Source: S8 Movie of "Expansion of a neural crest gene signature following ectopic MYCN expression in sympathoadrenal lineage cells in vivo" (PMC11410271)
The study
The authors express human MYCN, an oncogene linked to neuroblastoma, in sympathoadrenal cells of zebrafish larvae and examine how these neural crest-derived cells develop. They focus on the superior cervical ganglion (SCG), the first and most anterior sympathetic ganglion to form.

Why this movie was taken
It is the MYCN-overexpressing member of a pair of live recordings; dbh:EGFP larvae are the control, filmed separately. The larva carries dbh:EGFP-MYCN and sox10:mRFP. Green is EGFP-tagged MYCN in sympathoadrenal lineage cells; magenta is membrane-bound RFP reporting sox10, a neural crest marker; yellow is a computed channel marking pixels above threshold in both. Single merged panel, cropped around the SCG from a wider confocal recording (crop described as a 60 µm cube). Larva anaesthetised, in agarose, at 28°C. Filmed from about 70 to 118 hours post fertilization; printed clock runs from 0 to 47 h 13 min over 74 frames (about 39 min apart if evenly spaced). No scale bar.

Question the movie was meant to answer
What is the sox10 reporter signal in and around the EGFP-MYCN cells of the SCG over this period?

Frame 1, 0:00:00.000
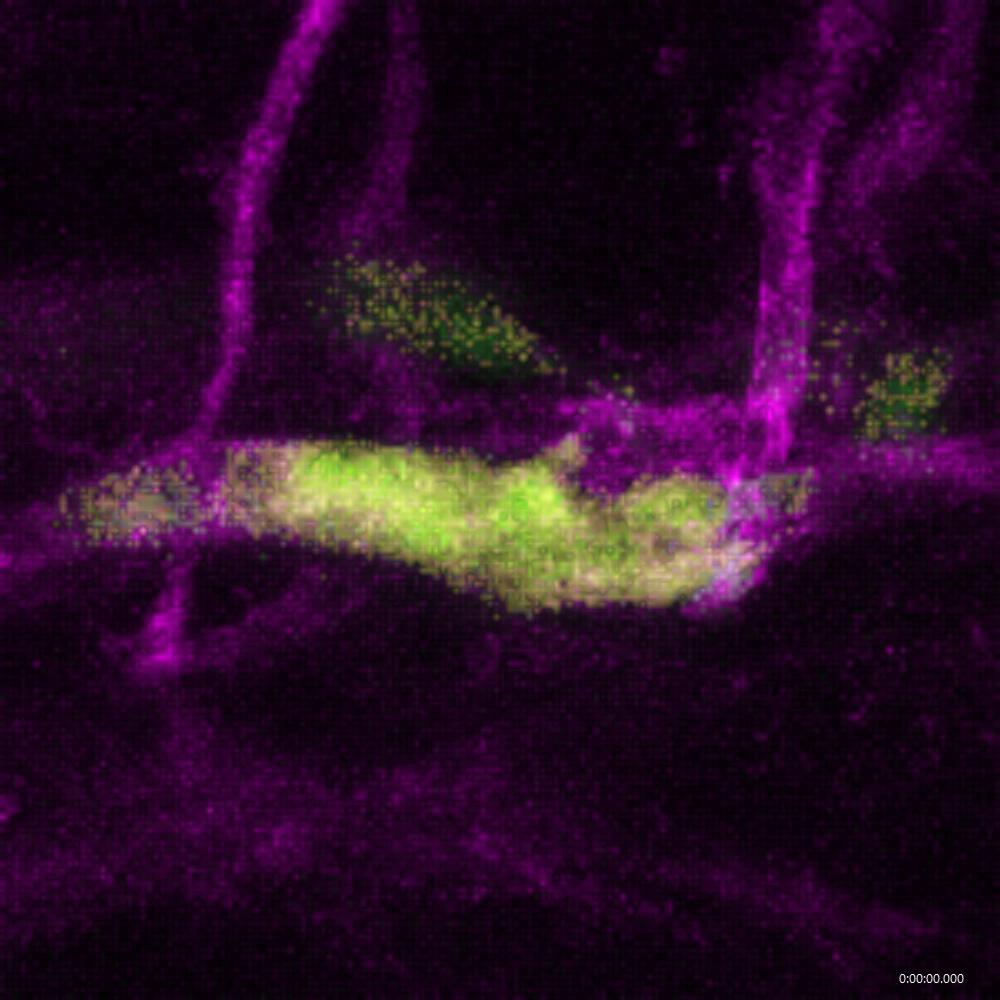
The superior cervical ganglion is built by neural crest cells that migrate in, settle and become noradrenergic neurons. In normal development, sox10 keeps crest cells multipotent and is then switched off as sympathoadrenal cells turn on genes such as *dbh*, while glia retain it. Here the dbh promoter drives MYCN in cells already committed to this lineage, so the recording asks whether those cells carry sox10 reporter signal, and whether they lose, keep or regain it.

At about 70 hpf the ganglion is already a compact, elongated cluster with strong EGFP-MYCN, though single cells are hard to separate. Nearly all of it scores as double-positive, with mRFP appearing relatively stronger at its margins and one end, and EGFP-MYCN dominating the core. Two fainter EGFP-positive groups lie apart from it. sox10:mRFP alone labels cords that meet the ganglion, probably nerves ensheathed by Schwann cells or their precursors.

The overlap does not yet prove active sox10 transcription: stable membrane RFP can outlast its promoter, and closely apposed glia could contribute. The overlap threshold also seems permissive, since it speckles the faint groups where mRFP is barely visible. How the signal changes will be more telling than its presence now.

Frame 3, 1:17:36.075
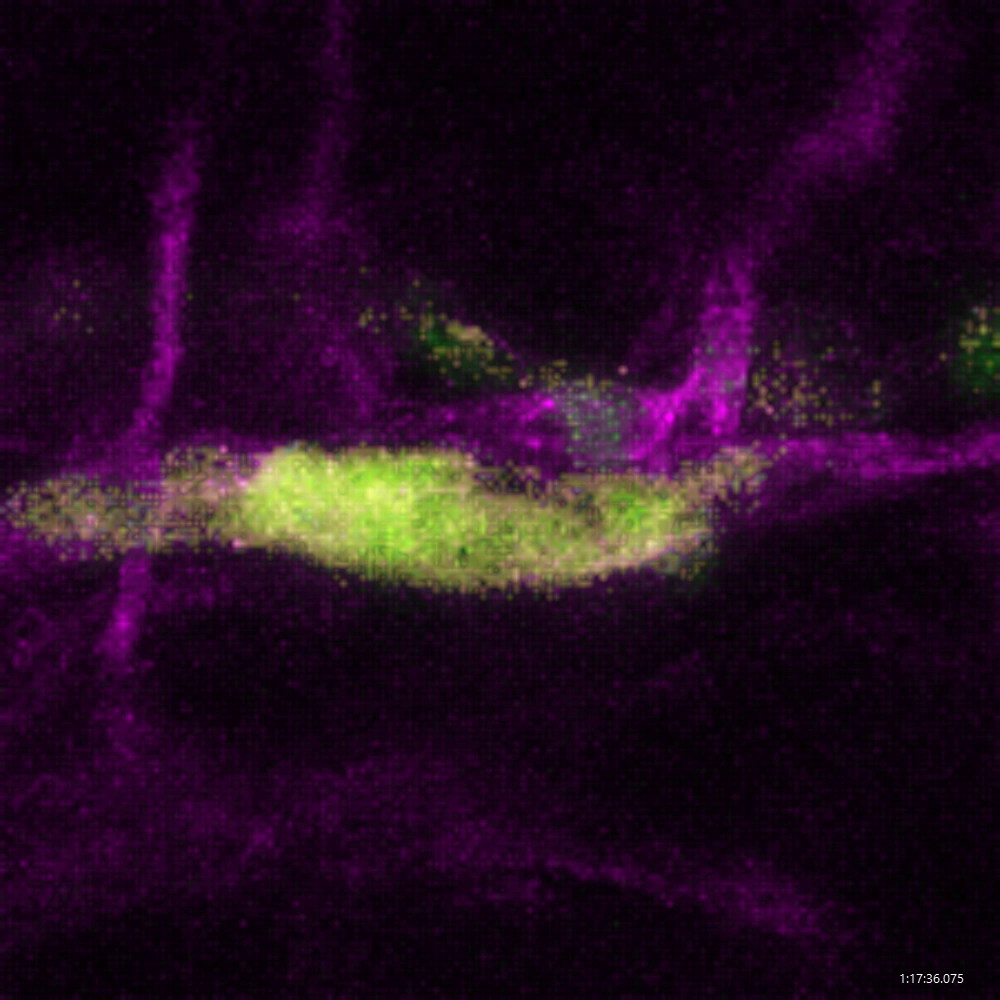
The ganglion keeps its identity over these 78 minutes: it stays a compact cluster, strong in EGFP-MYCN and still almost entirely double-positive. That is too short to tell continued sox10 transcription from long-lived membrane RFP. Its outline changes modestly, as a small projection toward the neighbouring sox10-positive tissue disappears, perhaps because a cell retracted or was packed into the mass.

The more mobile cells lie outside it. Weak EGFP-MYCN extends from the elongated neighbouring group into the sox10:mRFP meshwork beside the ganglion, then forms a rounded, cell-sized patch there. This could be a sympathoadrenal cell moving along glial or precursor tissue toward the ganglion, but no contact or entry is visible. The other faint group lies farther from the ganglion than before. Shortened nerve cords suggest a shift in the imaged depth, so neither movement is certain. The overlap mask marks the new patch only sparsely despite visible EGFP and mRFP, so its coverage is not a reliable measure of co-expression in faint cells.

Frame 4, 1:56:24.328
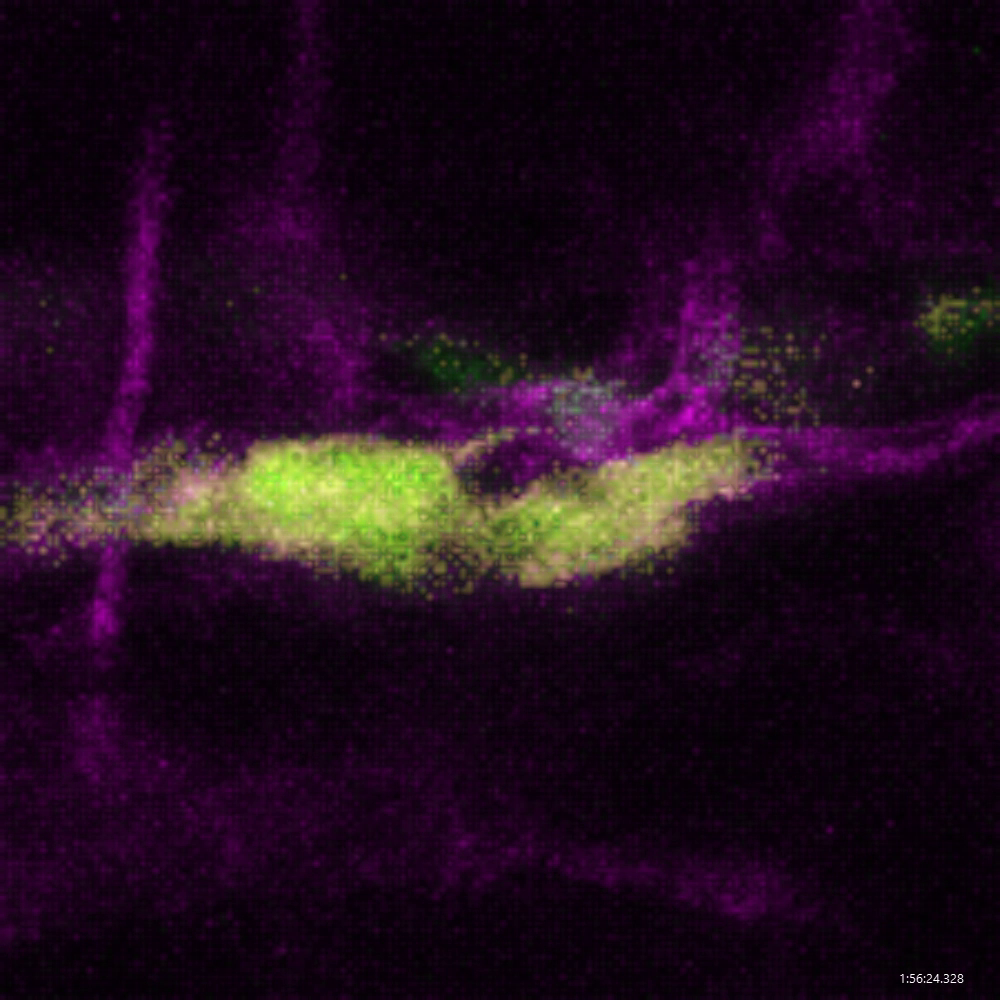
The ganglion cells rearrange without losing their mixed reporter signal. Within 39 minutes the mass becomes two lobes joined by a weaker, speckled bridge, with a notch on the side facing the sox10:mRFP meshwork. Neighbouring cells may have shifted or rounded up, loosening their packing there. The nerve cords drift together, which does not by itself explain the notch, but a change in depth or tilt could expose it.

From the larger lobe's shoulder, a thin double-positive strand now reaches toward the faint EGFP-MYCN patch in the meshwork. It could be a protrusion or the drawn-out edge of a cell. Because MYCN is mainly a nuclear protein, a fine process carrying the fusion would be unexpected, so its identity stays open.

The patch itself hardly moves relative to the meshwork, which weakens the idea that it is migrating into the ganglion. Both lobes remain largely double-positive, with EGFP-MYCN dominating the larger lobe's core; there is no clear loss of sox10 reporter.

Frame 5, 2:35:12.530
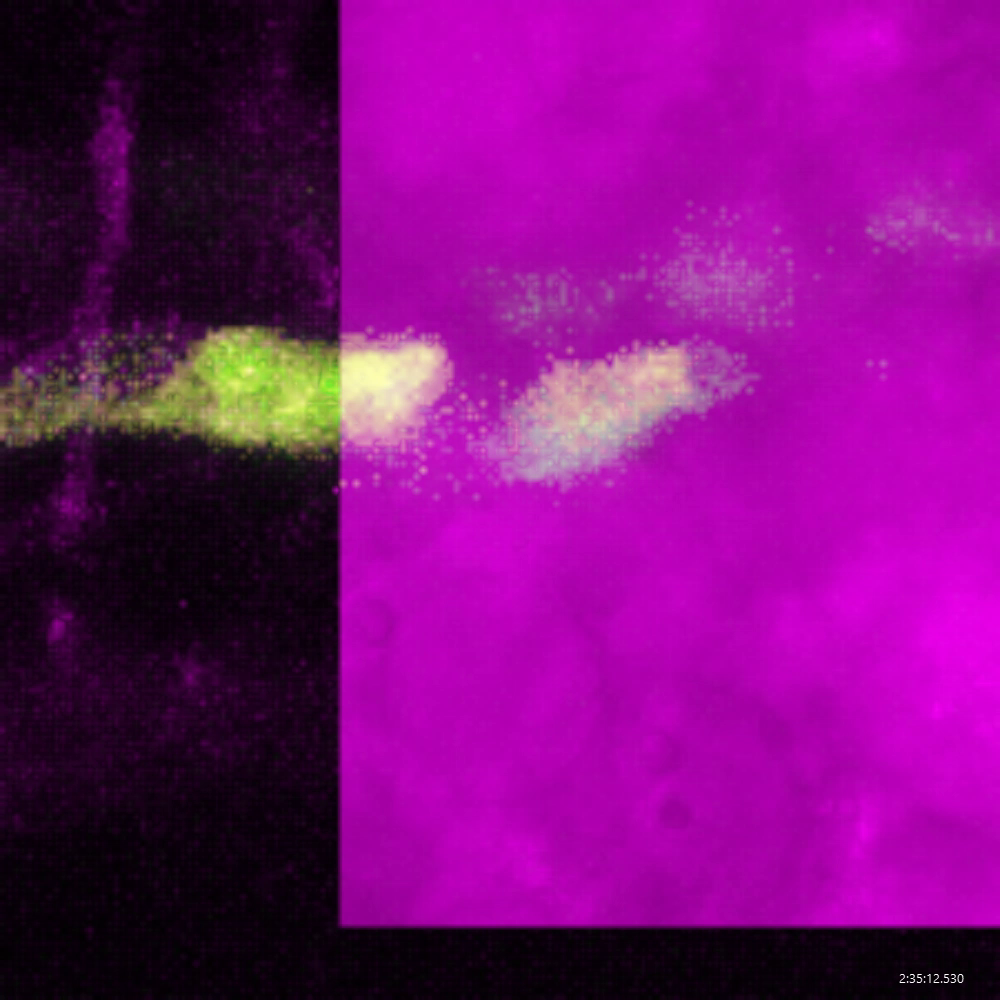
The two lobes of the ganglion persist, which supports a real arrangement of cells rather than a one-frame tilt. EGFP-MYCN still marks both, and the bridge between them is reduced to sparse overlap pixels. The cells there may have separated further, or the joining cells may lie outside the imaged depth, as the nerve cord has also become fainter and broken.

Sox10 status can be judged only at the end of the ganglion near the nerve cord, where it remains double-positive with EGFP-MYCN dominating the larger lobe. Elsewhere an abrupt, straight-edged flood fills the mRFP channel, an acquisition or stitching fault rather than sox10 activation; overlap there probably reports little more than EGFP above threshold.

The faint groups that remain detectable, including the patch in the former meshwork, keep their places relative to the ganglion once the drift of the whole field is allowed for, again arguing against migration into it. The thin strand can no longer be made out, but the flood could hide it.

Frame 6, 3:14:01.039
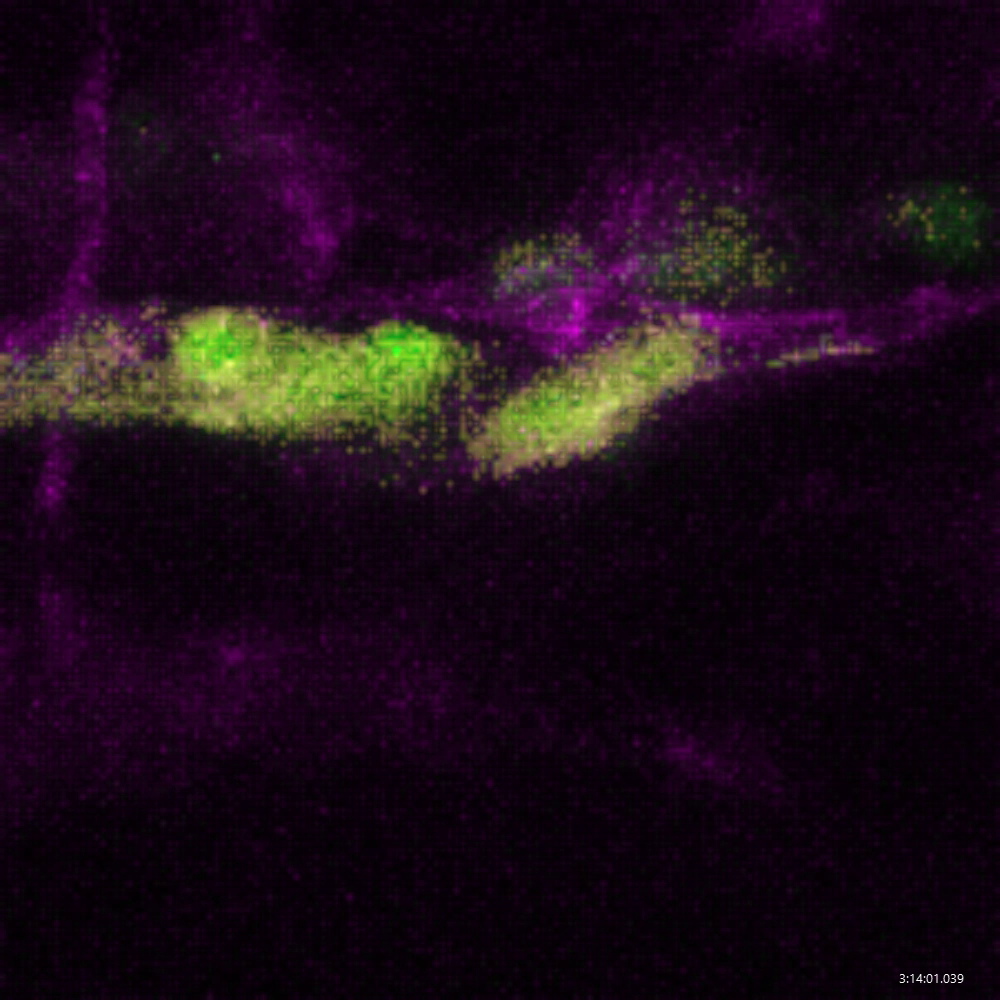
The ganglion resolves further into distinct cells. Along the larger lobe's edge facing the sox10:mRFP tissue, two rounded domains of strong EGFP-MYCN now stand out. Each is about the size of a small cell or nucleus, so they probably mark cells or nuclei with high MYCN against more mixed surroundings, though a small change in focus could also reveal them. Because the mRFP is membrane-bound, an EGFP-rich interior does not mean sox10 has been switched off there.

The mRFP flood has vanished, confirming it as a fault, and the smaller lobe can be read again: it is still largely double-positive. The lobes remain separated by a narrow, speckled gap, and sox10:mRFP-positive meshwork lies against them, consistent with glia or precursors.

A thin double-positive streak now lies beyond the smaller lobe, along a sox10-positive cord. It could be a neurite or a stretched cell, but it has no clear EGFP-positive link to the lobe. The faint groups hold their positions, with no sign of joining the ganglion.

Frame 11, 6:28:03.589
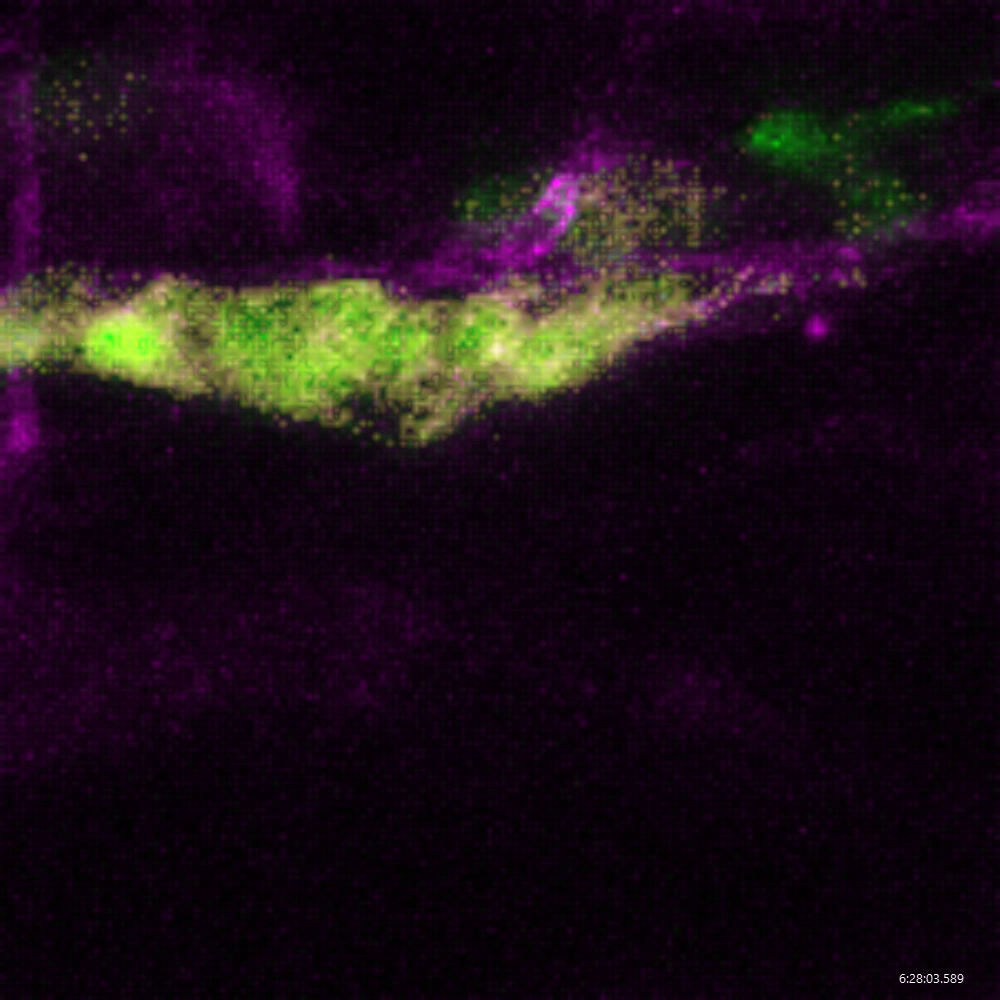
The ganglion becomes continuous again. The gap between its lobes, open since about 2:35, persists until 5:10, then fills by 6:28 as a rounded EGFP-MYCN-rich domain, probably a cell or nucleus, appears at the smaller lobe's inner end. A cell may have shifted into the gap or into focus; no division is visible. The two earlier rich domains blend into the mass and another stands out near the nerve cord, so this pattern reflects cell movement or focus rather than fixed MYCN differences.

Both lobes remain largely double-positive, still short of proving active sox10 transcription. Correcting the last note, the thin streak does join the smaller lobe: its tip tapers into it before it breaks up, favouring a neurite or stretched cell.

Beside the far faint group, an EGFP-positive cell with little mRFP emerges as a thin streak, then shows a body and process. It could be a migrating sympathoadrenal cell or an autofluorescent cell, and it does not reach the ganglion. Between the nearer faint groups, sox10:mRFP sharpens into a bright strand, perhaps a glial or precursor cell's membrane.

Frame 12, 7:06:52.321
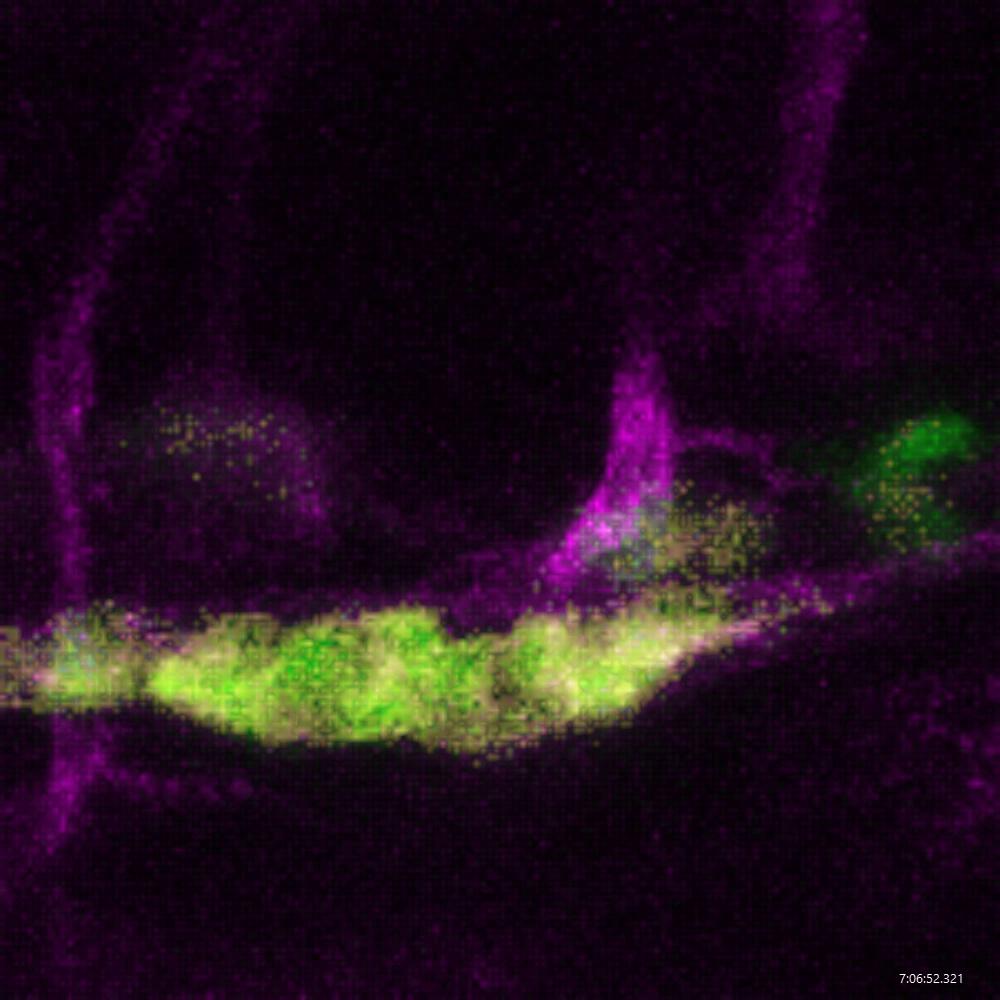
The ganglion keeps its mixed identity while its cells pack slightly more evenly. The whole field has shifted, but relative to that shift the mass remains continuous and largely double-positive. A dark pocket along its outer edge has mostly filled, and the EGFP-MYCN-rich domain near the nerve cord stands out less. Cells may have settled together, though a new depth could also do this.

The bright sox10:mRFP strand beside the ganglion now appears as the base of a thick cord, revising my single-membrane reading. It is probably a glia- or precursor-lined nerve branch brought into view, as other cords also reappear; this is too abrupt to read as sox10 induction. Faint EGFP-MYCN now overlaps its base, consistent with cells beside the branch or lying over it.

The far EGFP-positive cell has lost its visible process, and its body lies farther from the ganglion, in the direction that process pointed. It may have moved along it, but refocusing is possible; it is not joining the ganglion.

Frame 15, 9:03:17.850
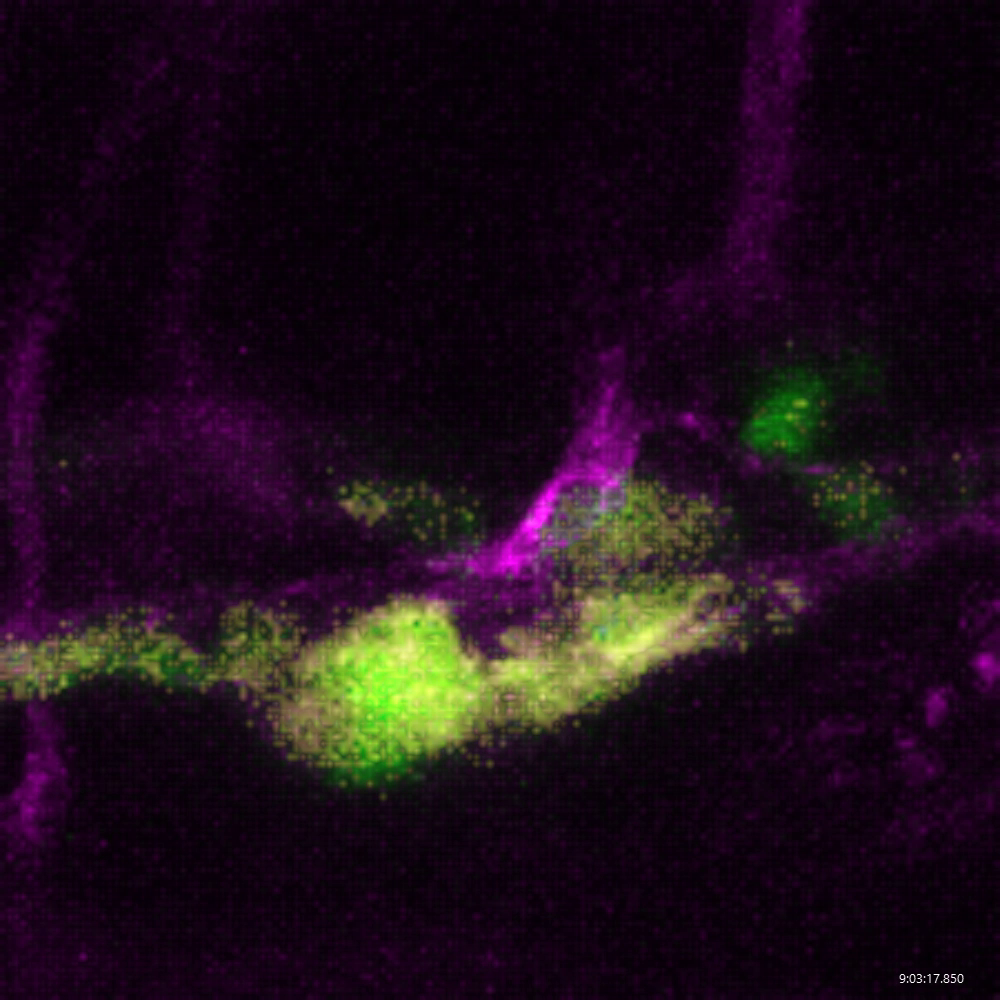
The ganglion cells pack into a tighter, rounder mass while keeping both reporters. The larger lobe goes from an elongated block to a compact ball, and its end toward the nerve cord thins into a sparse, speckled chain. The cells probably pull together there, although tilt could exaggerate it. A gap to the smaller lobe opens and closes within about 80 minutes, so that junction is labile. Both lobes remain largely double-positive, with no convincing loss of sox10 reporter.

Outside, the far EGFP-positive cell now reverses my outward-movement reading. After allowing for drift, it stretches toward the sox10:mRFP-lined nerve branch, then its rounded body appears there, leaving the far faint group in place. Process first, body following, suggests active migration, though its identity stays open.

EGFP also shifts progressively from the nearer faint group toward the branch, ending as a small patch, while diffuse mRFP stays behind. This revives possible sympathoadrenal cell movement toward the ganglion, but refocusing could mimic it and no entry is visible.

